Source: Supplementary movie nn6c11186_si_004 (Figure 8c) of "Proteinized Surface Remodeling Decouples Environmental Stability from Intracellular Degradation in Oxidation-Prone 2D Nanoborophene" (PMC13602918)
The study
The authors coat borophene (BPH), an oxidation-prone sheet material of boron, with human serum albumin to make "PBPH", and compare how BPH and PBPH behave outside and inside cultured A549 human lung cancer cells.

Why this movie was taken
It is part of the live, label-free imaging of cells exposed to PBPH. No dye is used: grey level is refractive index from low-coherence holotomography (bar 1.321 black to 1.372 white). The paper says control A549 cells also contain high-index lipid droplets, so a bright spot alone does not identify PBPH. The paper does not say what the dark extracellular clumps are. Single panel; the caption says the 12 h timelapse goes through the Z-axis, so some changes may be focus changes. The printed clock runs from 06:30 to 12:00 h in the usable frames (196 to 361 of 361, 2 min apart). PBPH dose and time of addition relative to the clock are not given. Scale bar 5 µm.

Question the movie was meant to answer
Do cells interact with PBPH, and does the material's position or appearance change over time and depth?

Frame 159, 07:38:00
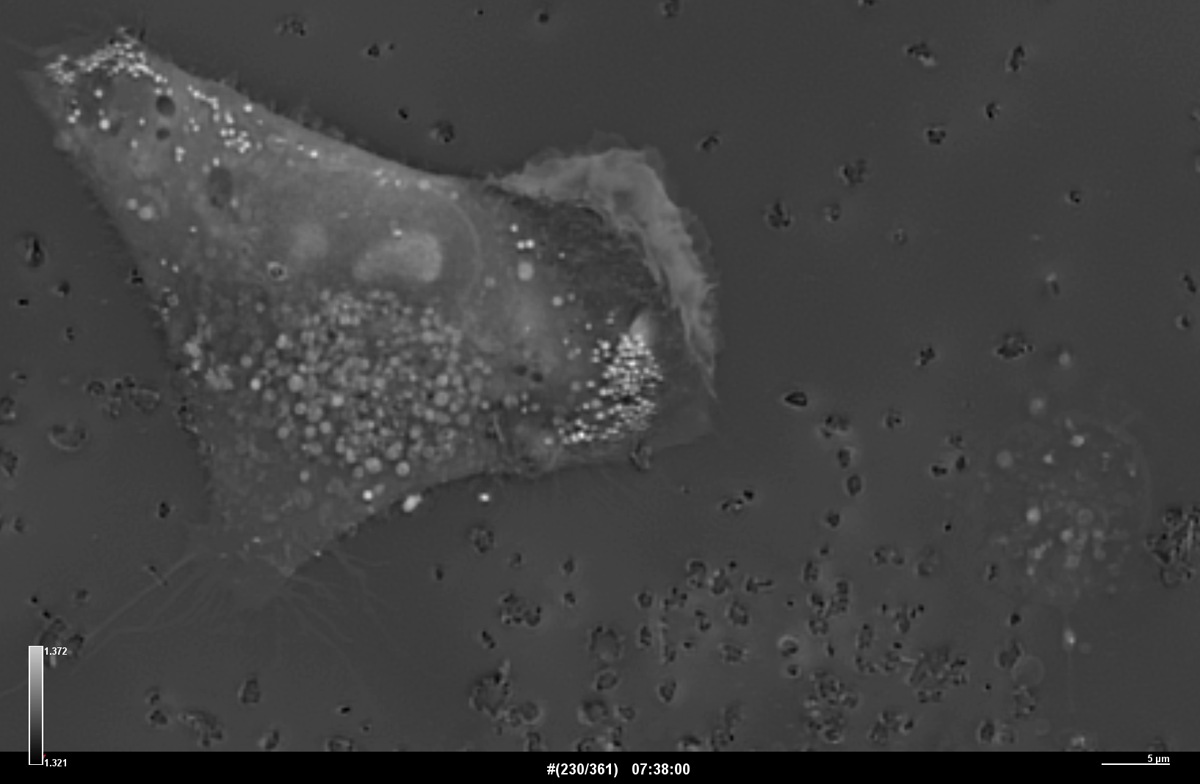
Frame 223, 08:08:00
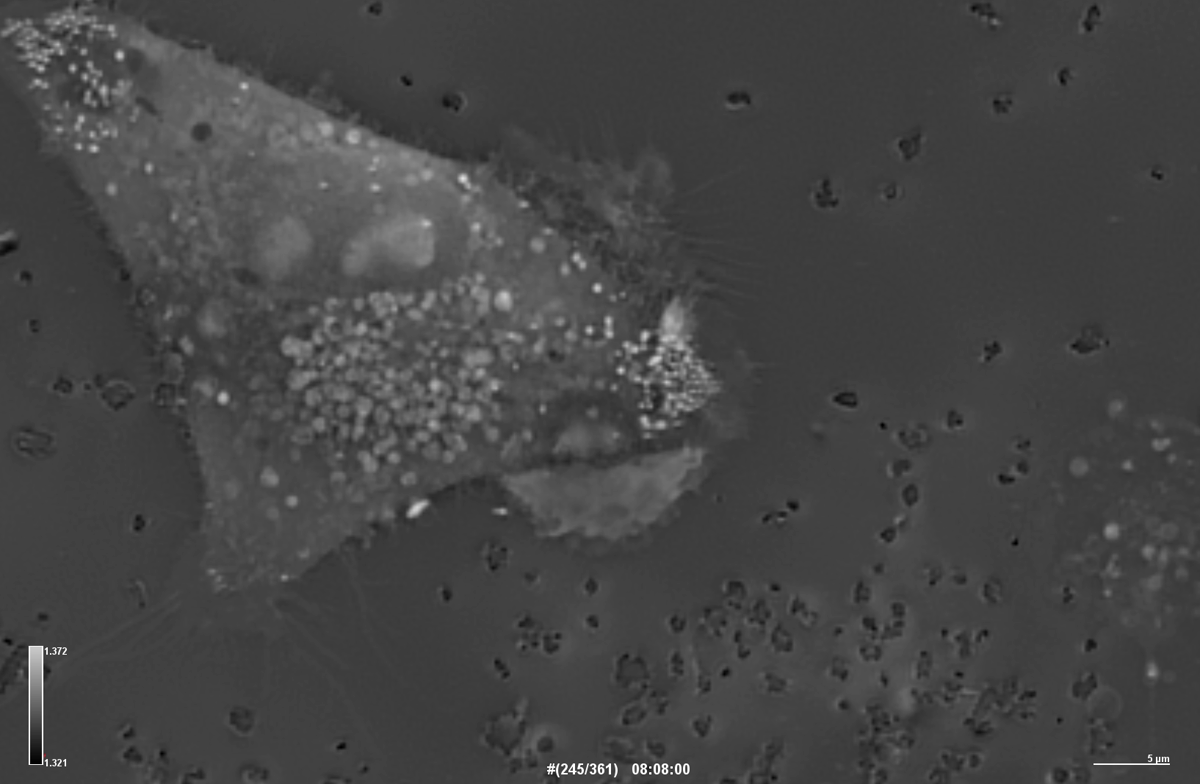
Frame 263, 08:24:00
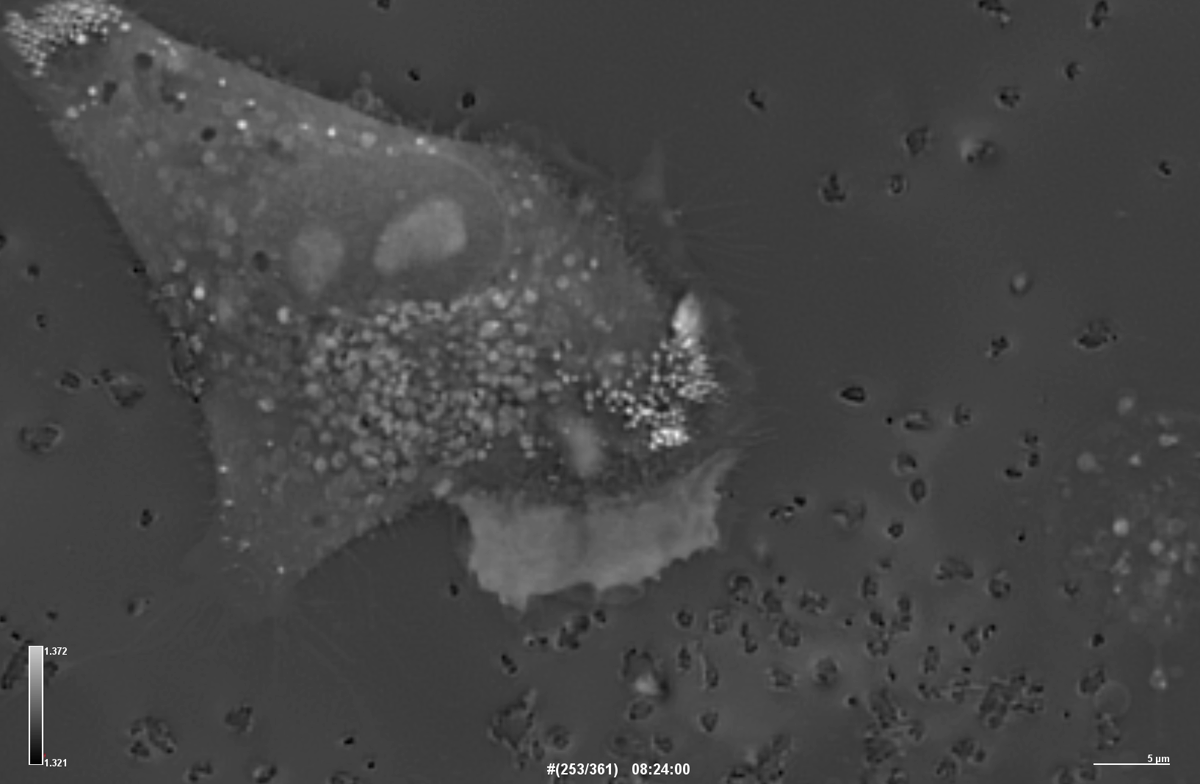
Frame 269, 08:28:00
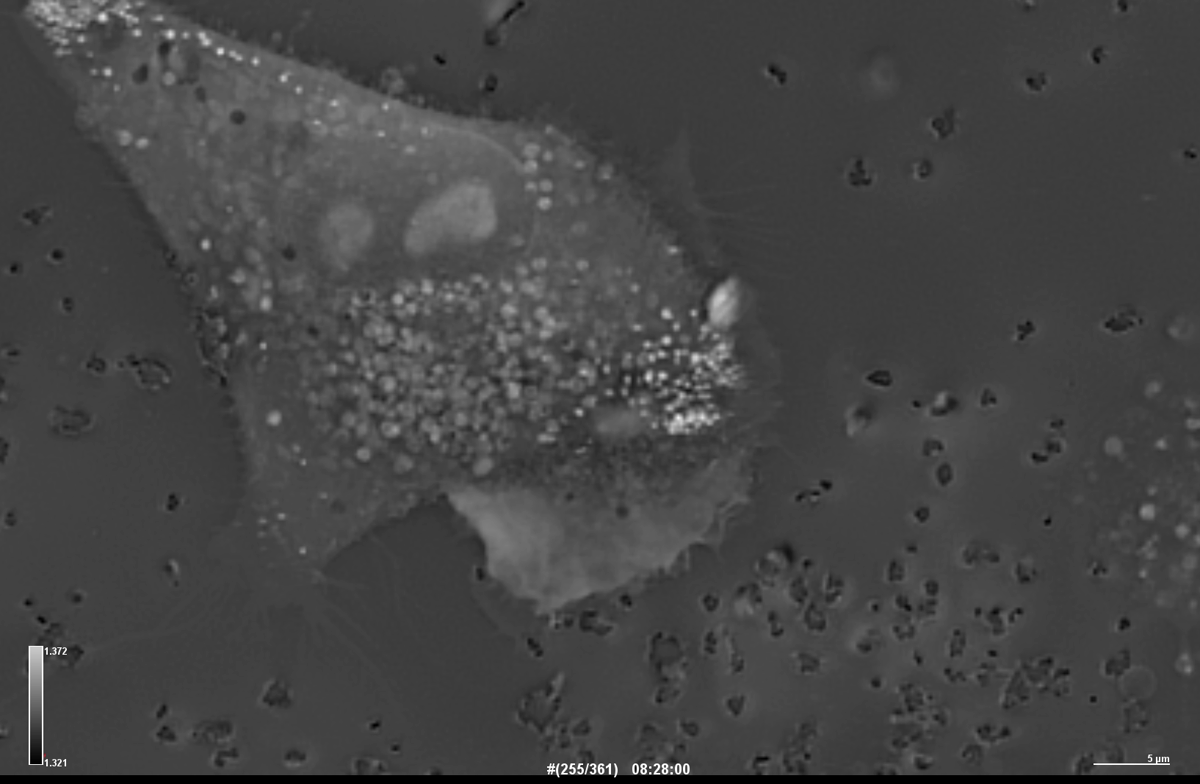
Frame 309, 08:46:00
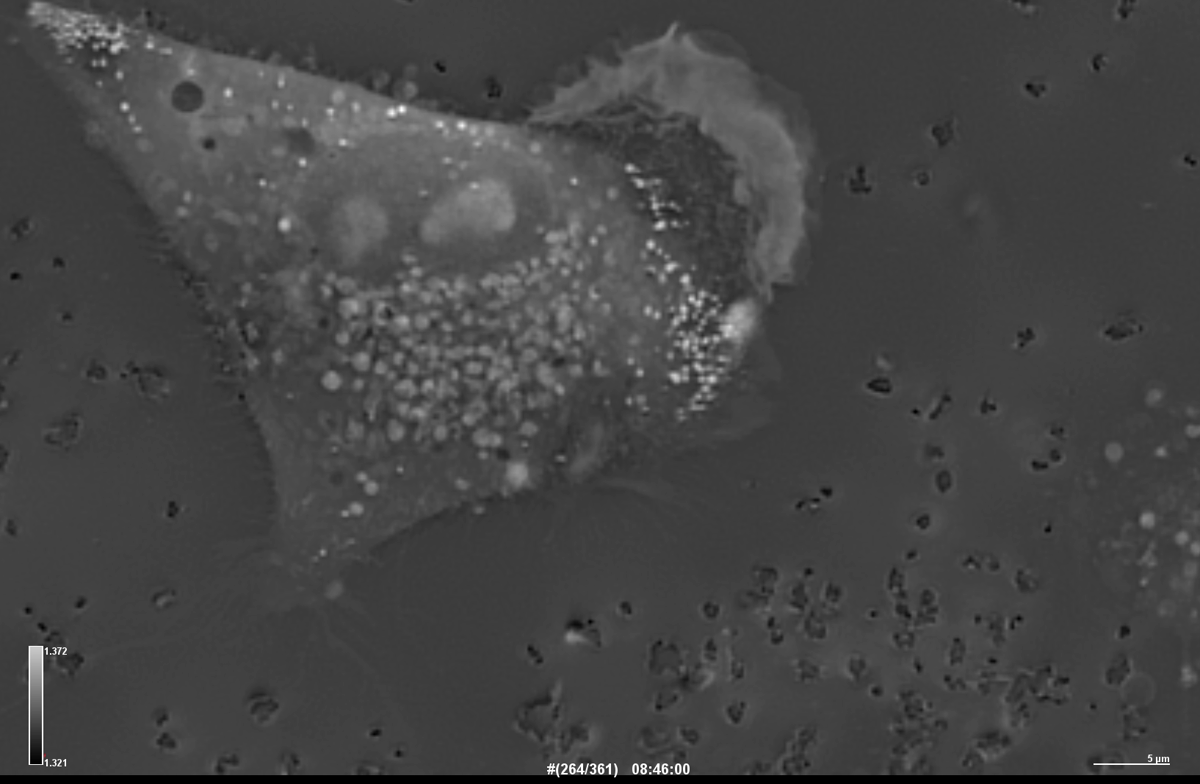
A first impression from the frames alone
A captured clump-like body seems to pass from abutting the margin to lying among the organelles. Seen: a ring-shaped clump is lost under a flap at 07:14-07:16 and a blurred body appears at the flap's base. At 09:30-09:54 a ragged, dark-edged object abuts that margin. From about 10:06 to 11:02, including after the covering sheet has withdrawn, an elongated high-index blurred body lies several micrometres inside the cell outline beside the organelle cluster, with a low-index, organelle-poor zone around it. At 11:28 it is brighter and surrounded by organelles, and by 11:40-11:50 it is near the margin again. Inference: if this is one object, it changed from margin-bound to inside the cell's projected outline between about 09:54 and 10:24. It could be engulfed, pressed into the dorsal surface, or carried rearward on it. The organelle-poor zone could be real displacement by an internal object or an optical shadow of something above the focal plane. This is the best uptake candidate in the movie, but neither internalisation nor PBPH identity is shown.

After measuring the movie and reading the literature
Clump rides on cell, uptake not shown
A clump that seems to move into one lung cancer cell is more likely stuck to the cell's sloping flank, because another movie of the same cell shows it at other depths as a sharp dark clump beside the cell outline for part of that time.

What cannot be tested comes first: there is no membrane marker, no raw z-stack and no usable side view, so no position relative to the membrane is proven. Everything here is one clump in one cell.

The reader saw a clump at the flank of an A549 cell that later seemed to lie among the organelles. The pixels bear out much of that. A ring-shaped clump lies off the margin from the first frame, a flap sweeps over it, and a blurred body appears at the flap base. A ragged object abuts the margin at frames 395-461, a flap covers it, and a pale blurred body then lies inside the outline.

The one-way story does not hold. A similar body was inside or behind a flap at 223-335 and back at or beyond the margin at 341-461. At least one earlier inward swing was thus reversed. Identity under the flaps is inferred.

The best test comes from si_005, which shows the same cell over the last two hours at several depths. Its frame 203 matches main frame 513 (10:16) at correlation 0.975, against 0.79 or less at neighbouring times. There the body is the same pale blur. In planes with a smaller cell section it becomes a black ragged clump about 1.2 um away, beside that section. By eye this holds for about 10:18-10:58 and again at 11:54-12:00. That these planes are higher is inferred.

Some results go against a clean account. For about 11:02-11:50 the clump has no clear outline, and this includes the time when the body is brightest in the main movie. The dark-pixel count is not monotonic through focus, and the Laplacian falls, because organelles dominate the box. The authors' green colour for the body is weak evidence, since spots inside the cell are green too.

I therefore put a clump on the sloping outer flank, imaged out of focus, at about 75%. A transient cup (13%) and engulfment (8%) remain open, mainly in the unclear window. What moves the clump, what it is made of, and whether it adheres are untested. Other movies were only surveyed, so nothing is claimed for other cells or for the protein coat.

The paper's passages read do not discuss the clump; its figure images could not be seen. Surface-bound beads carried inward without uptake are known (PMC5299216). What is left is small: in this movie, a bright body inside the outline in one plane should not by itself be counted as uptake.

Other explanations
(1) Partial or reversible cup in the cell surface, most likely in 11:02-11:50: about 13%. For: outline lost among organelles. Against: clear dark clump at the edge again at 560-585.
(2) True engulfment: about 8%. At 09:54-10:24 it is opposed by the clear dark clump beside the cell section at 10:18-10:58. A later engulfment at about 11:02-11:50 is not excluded; it would need the object near the edge at 12:00 to be re-exposed or a different clump.
(3) Two objects confused under a flap: about 4%. For: hidden or indistinct stretches. Against: sequence 461-499 at 2-min steps and the 1.2 um match across depth.
(4) Pan and zoom of the movie: bar changes 62-77 px; position was judged against the cell margin, not the frame, but drift was not measured separately.

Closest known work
PMC5299216 (opened; first part read): beads bound to a fibroblast lamellipodium are carried on the cell surface toward the nucleus by actin flow. Same: surface cargo moves inward in projection without uptake. Differs: defined beads, one-way transport, no label-free tomography, not A549. Left as new: only this one clump's in-and-out movement under flaps, and the warning that its contrast changes with depth.
PMC2518865 (abstract only): virus particles transported on cell protrusions before entry.
PMC8355319 (abstract only): 3D macropinosome formation from colliding ruffles; such closure is not shown here.
PMC13602918 (source, opened): infers macropinocytosis of PBPH from inhibitors and boron measurement. Six searches found no paper on this exact effect, which is not proof of absence.

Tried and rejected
Automatic margin distance: mask left out the thin lamella. Footprint contrast through focus: largest dark component was another clump. Laplacian as sharpness of the clump: went the other way because organelles dominate the box. XZ/YZ panels: too coarse. si_010: call limit reached. Withdrawn from my first draft: continuous support for an outside position to the end, the claim that other movies repeat it, and that drift is negligible.

